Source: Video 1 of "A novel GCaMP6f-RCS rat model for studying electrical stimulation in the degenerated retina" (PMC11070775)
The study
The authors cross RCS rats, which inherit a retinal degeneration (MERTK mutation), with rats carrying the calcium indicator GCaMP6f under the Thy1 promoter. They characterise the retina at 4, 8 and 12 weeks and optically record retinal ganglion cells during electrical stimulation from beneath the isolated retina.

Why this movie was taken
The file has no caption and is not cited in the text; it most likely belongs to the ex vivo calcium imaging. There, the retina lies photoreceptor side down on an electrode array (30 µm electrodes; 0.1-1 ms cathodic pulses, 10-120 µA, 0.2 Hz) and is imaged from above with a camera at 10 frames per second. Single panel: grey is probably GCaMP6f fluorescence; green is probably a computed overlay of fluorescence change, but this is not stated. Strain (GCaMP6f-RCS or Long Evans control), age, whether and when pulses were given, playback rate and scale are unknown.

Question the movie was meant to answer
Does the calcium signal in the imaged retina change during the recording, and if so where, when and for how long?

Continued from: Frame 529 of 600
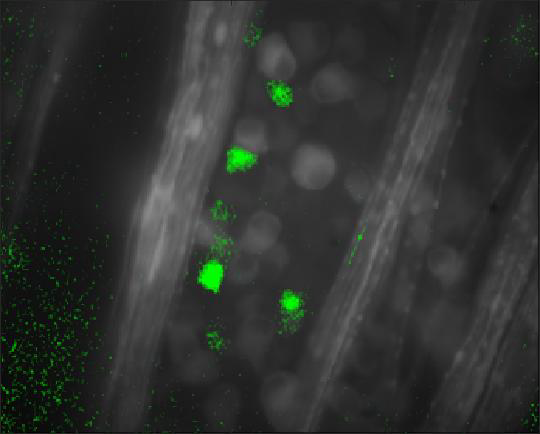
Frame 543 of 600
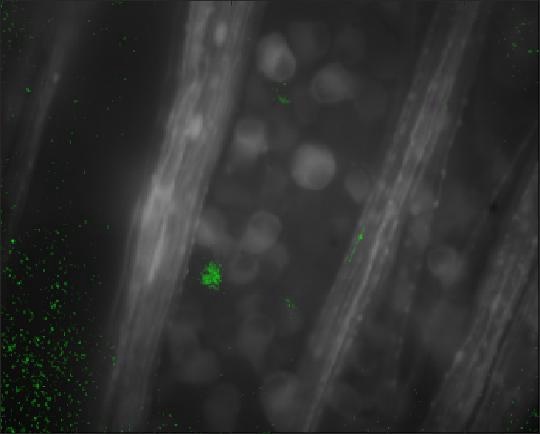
The ganglion cells are clearing the calcium from the stimulus at 518 in nearly the same pattern as after 468. At 543, 2.5 s after the label, two somata hold only traces and the slowest, beside the thickest bundle, is still moderate, just as at the equivalent frame 493. This repeat suggests that the stimulus setting has held and that recovery time is a stable property of each cell.

The order of recovery adds something new. A strongly raised soma higher along that bundle empties between 529 and about 536, while the cell above it, weaker at 529, fades gradually and outlasts it by at least 0.5 s. Unequal calcium loads alone cannot easily explain that crossover, so these cells probably differ in pump or exchanger capacity, buffering, indicator level or how long they keep firing.

No soma shows a renewed rise, so late bursts remain unsupported. The axon-bundle signal has lasted about 30 s but has dwindled to little more than its original spot.

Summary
Retinal ganglion cells load calcium through voltage-gated channels when they spike, then pump it out, and GCaMP6f probably reports that cycle here. Single-frame "Stimulus" labels come every 50 frames from 18 to 568. This matches 0.2 Hz at 10 camera frames per second, the rate assumed here. The twelve labels behave as four sets of three. At 18, 68 and 118 no group response stands out, and a few cells fire independently. At 168, 218 and 268 a local group responds together, most cells nearing rest in about 1 to 2 s. From 318 signal briefly covers about two thirds of the field, and one cell stays raised for over 3 s. From 468 it covers nearly nine tenths, including more distant cells. These steps fit increasing stimulus strength or duration, though the settings are not shown. Followed somata return to or near rest before the next pulse, while spontaneous firing thins. The field-wide signal lasts about half a second and may combine dendrites, axons and scattered light. The last response, at 568, resembles the two before it and is almost cleared at 600.

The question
Yes: the calcium signal changes, first in scattered cells and then together after nine of twelve labels, mainly in somata between the two main bundles. The rise begins within the labelled frame or the next one and peaks within about 0.2 s. Most cells recover in about 1 to 2 s and the slowest in over 3 s. Saturation hides peak size, and true playback rate is inferred only from the label spacing. Two companion recordings carry the same labels but respond even to the first set, so threshold differs between recordings. The movie cannot separate direct from bipolar-driven excitation, show spike counts, or reveal whether this is degenerated or control retina.

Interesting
Responses shrink within the first effective set: peak coverage falls from about 26% of the field to 12% and 7%. The later sets mainly clear faster. One companion recording declines steeply within sets; the other mostly weakly. Synaptic input or excitability may depress even at 0.2 Hz, although in mouse retina desensitisation was not obvious at 2 Hz [PMC9407683]. I am sure of the pattern, less of the cause, since overlay sensitivity may drift. Randomising amplitudes, then blocking synaptic transmission, would test it.

The slow-clearing cell, with no clear activity at its site before 168, responds for about 1 to 2 s to three pulses, then for over 3 s from 318. It may cross a threshold for prolonged firing, or clear calcium slowly. The repeat is convincing, the mechanism uncertain. Patch recording during imaging, then cell-type staining, would separate these.

The narrow axon-bundle signal appears abruptly at 243, lengthens for several seconds, then fades slowly, still faint at 600, largely independent of pulses. It could be sustained calcium in an injured axon, or lodged material or displaced tissue. I am unsure. A calcium-insensitive second label and later imaging for axonal swelling would distinguish them.

